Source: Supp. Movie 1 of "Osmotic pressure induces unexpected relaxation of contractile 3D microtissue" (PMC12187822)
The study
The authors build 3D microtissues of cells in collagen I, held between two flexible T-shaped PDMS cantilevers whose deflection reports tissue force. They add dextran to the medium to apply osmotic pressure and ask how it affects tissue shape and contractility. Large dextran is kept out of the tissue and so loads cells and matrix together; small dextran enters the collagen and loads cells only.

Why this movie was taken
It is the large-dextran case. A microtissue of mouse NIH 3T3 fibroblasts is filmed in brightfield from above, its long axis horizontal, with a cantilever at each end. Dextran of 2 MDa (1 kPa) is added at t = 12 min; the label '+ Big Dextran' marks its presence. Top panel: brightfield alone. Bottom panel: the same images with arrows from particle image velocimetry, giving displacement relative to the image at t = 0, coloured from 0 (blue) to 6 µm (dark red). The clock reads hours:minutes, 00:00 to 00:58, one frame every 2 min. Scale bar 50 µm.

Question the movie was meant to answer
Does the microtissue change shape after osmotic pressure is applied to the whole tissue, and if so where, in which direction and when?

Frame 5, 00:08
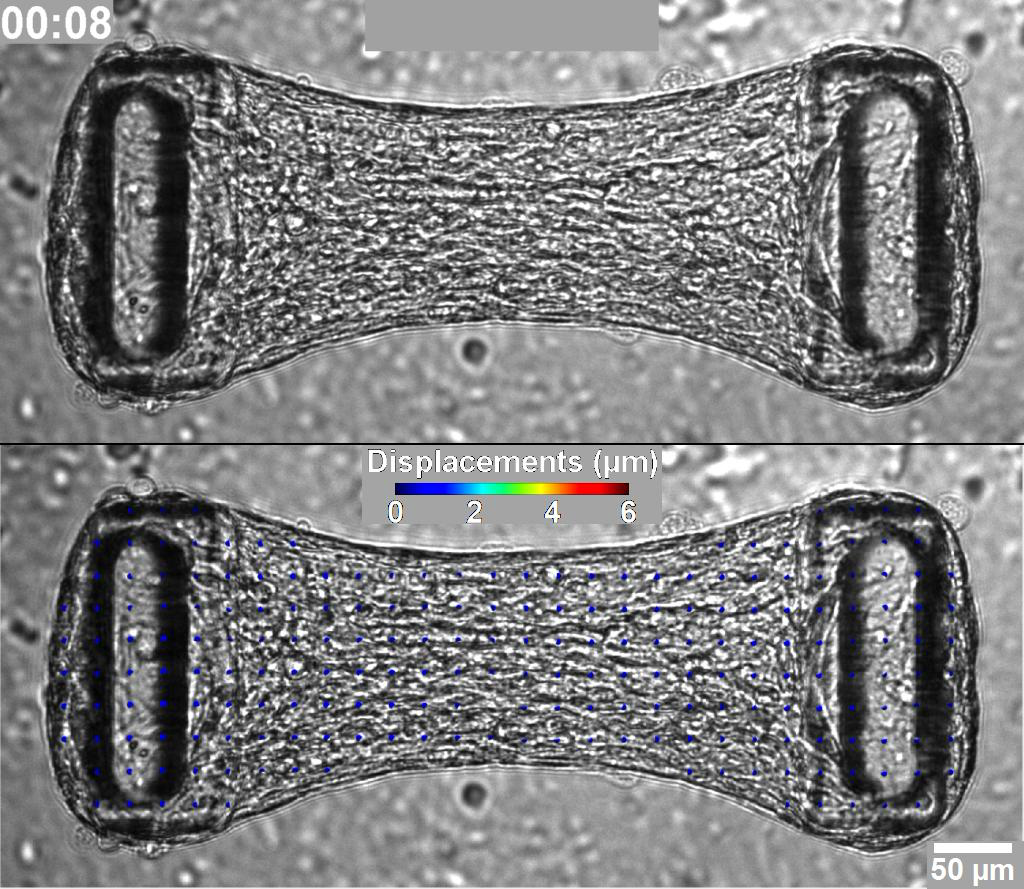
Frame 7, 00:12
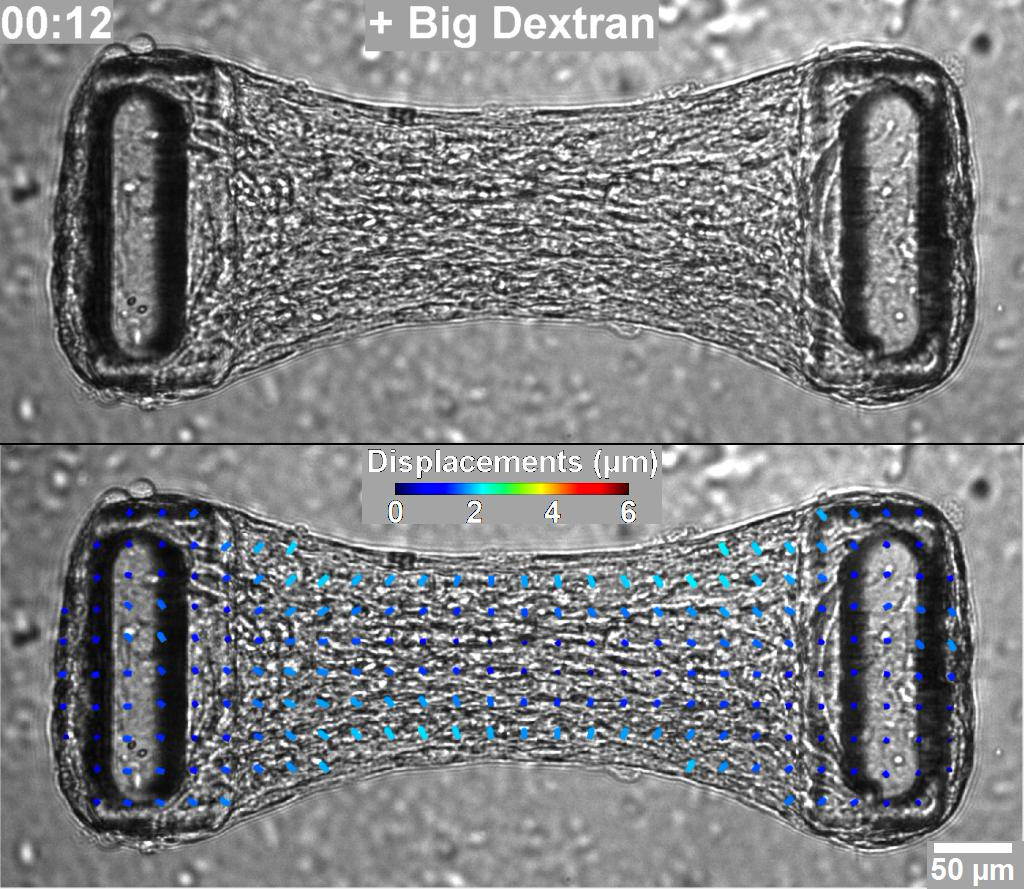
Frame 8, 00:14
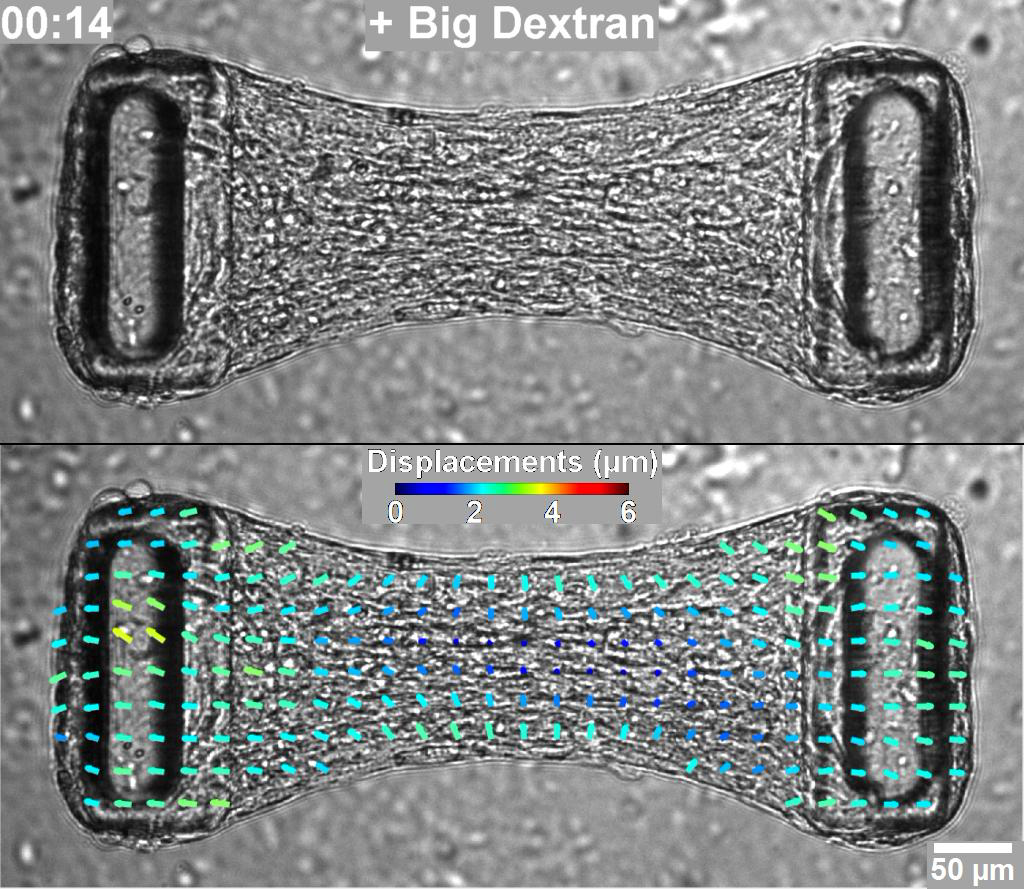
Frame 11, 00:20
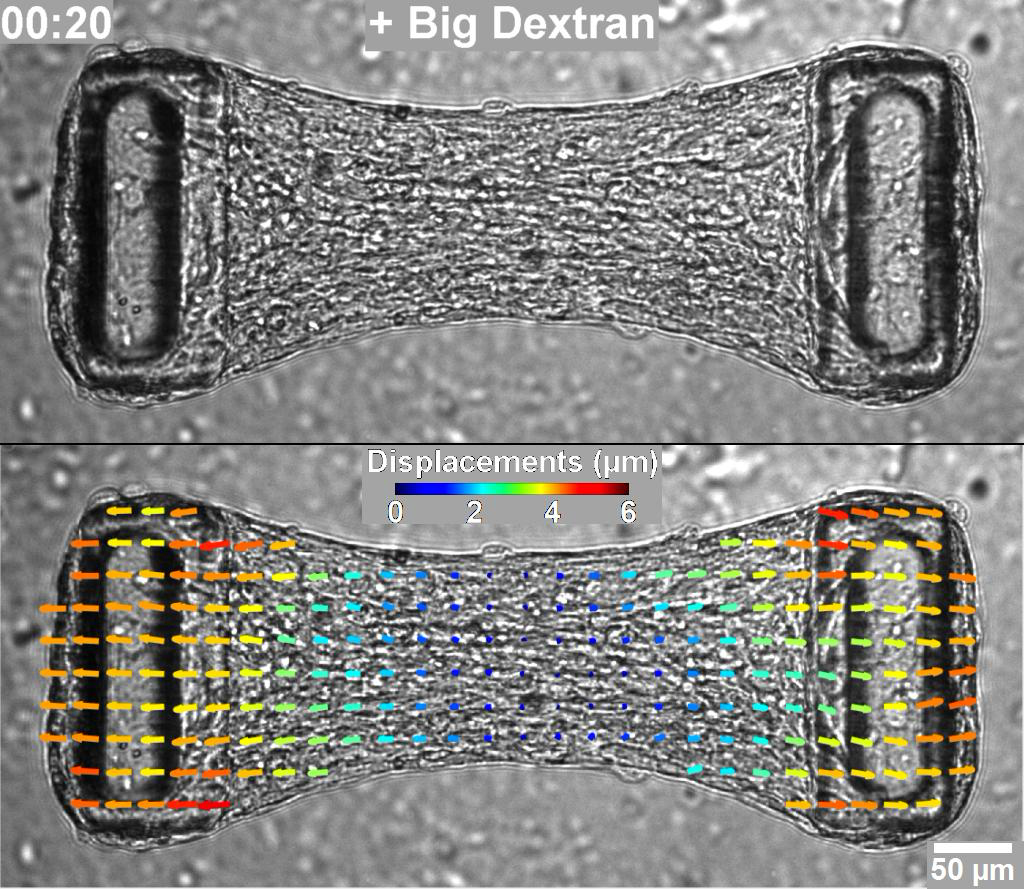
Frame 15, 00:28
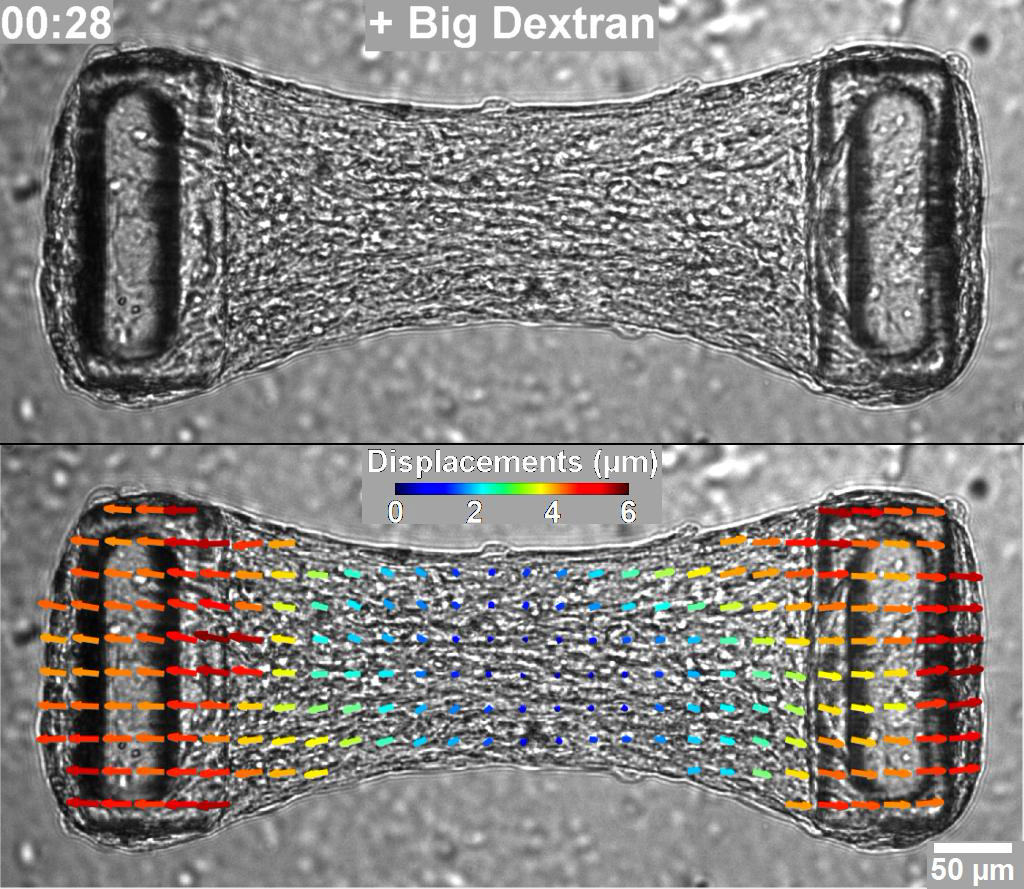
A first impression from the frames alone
Global compression makes the tissue longer and lowers its net pull, with no visible lag. Seen: the caps are almost still until 00:10, are already displaced outward at 00:12, reach about 4–4.5 µm by 00:20, then creep to about 00:28. Established: outward recoil of elastic cantilevers means lower net pull. An isotropic squeeze or a contractile boost should instead bring the caps together, and the companion small-dextran tissue does draw them inward. Inference: compressing cells with their matrix lowers contractility. The onset within one 2 min interval is fast for a signalling response, so the first micrometre may be passive (sideways squeeze, fibre reorientation) and only the later part active.

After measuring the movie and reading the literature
Squeezed tissue lengthens as its pull drops
When a fibroblast-collagen tissue held between two flexible posts is squeezed by large dextran, it first narrows and then lengthens over about 15 minutes as its pull on the posts falls; this is the published main result of the paper.

What cannot be tested here comes first. No movie reports myosin activity, tissue thickness or events faster than 2 min, and no decellularized tissue was returned to the live prestress. The cause of the force drop is therefore inferred.

A tissue pulling on two flexible posts might be expected to shorten when squeezed from all sides. In the one live large-dextran movie it lengthens. The post slots are still until 00:10, have separated by about 1.4 µm at 00:12, 4.9 at 00:14, 8.4 at 00:20 and about 9 at 00:28, then hold. Both caps move outward, so net pull falls, by about 2.1 µN at the published post stiffness. The reader's observation is confirmed in 1 of 1 tissue.

It omits the first event. At 00:12 the main motion is sideways: the tissue narrows by 3-5 µm, and the authors' arrows show it. The narrowing then reverses while the posts separate by about 4 µm more. About half of the lengthening thus comes with narrowing, which passive squeezing could drive, and half without it.

I tested this reading and narrowed it. Inner texture ends wider than it began in 7 of 7 column blocks, but the outline returns only to about its starting width, so an overshoot is not confirmed. Width also rebounds under small dextran, without lengthening, so rebound alone does not prove tension loss.

The two control time lapses show no elongation (2 of 2). Small dextran brings the caps together by 2.3 µm, then leaves them about 0.9 µm closer. In decellularized tissue the caps drift by 0.4 µm or less although the edges narrow. A 26% loss of its remaining force would give about 2.3 µm, if it had the mean force in Fig. 3d. Background motion is 0.5 µm or less.

The interpretation is partly supported. Lower net pull is seen. Reduced myosin-driven contractility is likely, helped by the paper's drug series, but buckling or passive loss of prestress is open, as the authors say. 'No visible lag' cannot be judged within 2 min.

None of the core is new. The title, abstract, Fig. 2 and movie caption report transient sideways compression, elongation and a force drop over about 15 min, with cell-only, decellularized, dose, washout and drug tests. All five figures were opened; supplementary figure images could not be shown. The matrix-as-sensor idea was published earlier for spheroids. What remains is a width time course from one tissue, so I score it low.

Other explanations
1. Passive sideways squeeze (Poisson elongation) drives it all. For: about half the lengthening occurs while the tissue narrows, and thickness is unseen. Against: about 4 µm more comes while width recovers; the decellularized tissue narrows without lengthening, though it narrows less; the authors reject it. About 12% for the whole, about 50% for a share of the first 1-4 µm.

2. Passive loss of prestress in a cell-tensed network (collagen or actin buckling, poroelastic reordering) with unchanged myosin drive. For: a constant fractional drop fits it; the authors list buckling as an alternative. Against: the scaled prediction fails in one decellularized tissue, assuming mean force. About 20%. Not separable here from reduced myosin activity.

3. Osmotic effect on cells alone. Against: small dextran at the same pressure pulls the caps inward (1 tissue); single cells do not relax (Fig. 3b). Under 5%.

4. Imaging artefact (refraction, focus, drift, PIV reference). Against: opposite cap motion, background 0.5 µm or less, and almost no cap motion in decellularized tissue in the same dextran. Under 2% for the cap motion. It could bias width by 1-3 µm (reference dependence).

5. Tissue slipping on the caps. Against: the PDMS slot edges themselves move; unevenly anchored tissues were excluded. About 2%.

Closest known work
PMC12187822 (opened, source paper; nearest): same tissue, same observation, same interpretation, with small-dextran, decellularized and blebbistatin tests. Missing: myosin phosphorylation, RhoA or calcium reporters, sub-minute sampling, width-time plots in the figures seen. Nothing in the finding is left as new; only the width time course is extra.

PMC8064752 (opened in passages): same large/small dextran method in CT26 spheroids; global but not selective compression affects growth and motility, matrix as pressure sensor. Differs: no post force, no elongation; cytoskeletal drugs had a negligible effect on effective compressibility.

PMC5714996 (opened in passages): in collagenous membranes tension depends on the chemical potential of the bath, a passive coupling relevant to rival 2. Differs: excised membranes at imposed stretch, bath salinity lowered, no cell contractility readout.

PMC7500532 (opened in passages): stress relaxation and recovery of microtissues after stretch. Differs: tensile steps, no osmotic load.

PMC8064746 and PMC10618488: seen only in search results, not opened.

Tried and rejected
- Width overshoot: claimed from inner texture, then tested against the outline in column blocks; not confirmed, so dropped as a claim.
- Rebound as proof of tension loss: dropped, because small dextran also rebounds.
- 'Dead matrix stays narrowed': true for the outline, but inner texture recovers from about -0.6 to -0.1 or -0.2 µm by 00:58, so not used as a contrast.
- Phase correlation failed (API error); replaced by template matching.
- Slot-interior boxes (Lpost, Rpost) wander by 1-2 µm with scores near 0.5; replaced by slot-edge profiles.
- Top background box (bgT) overlapped the tissue outline; dropped.
- Body stretching before the caps (31% against 6% of plateau at 00:12): slot edges give 14%, so method-dependent.
- Lag test by onset fits: sampling too coarse to claim or exclude 1-2 min.
- Chained tracking accumulates error (12 against 9-10 µm); only its sequence was used.

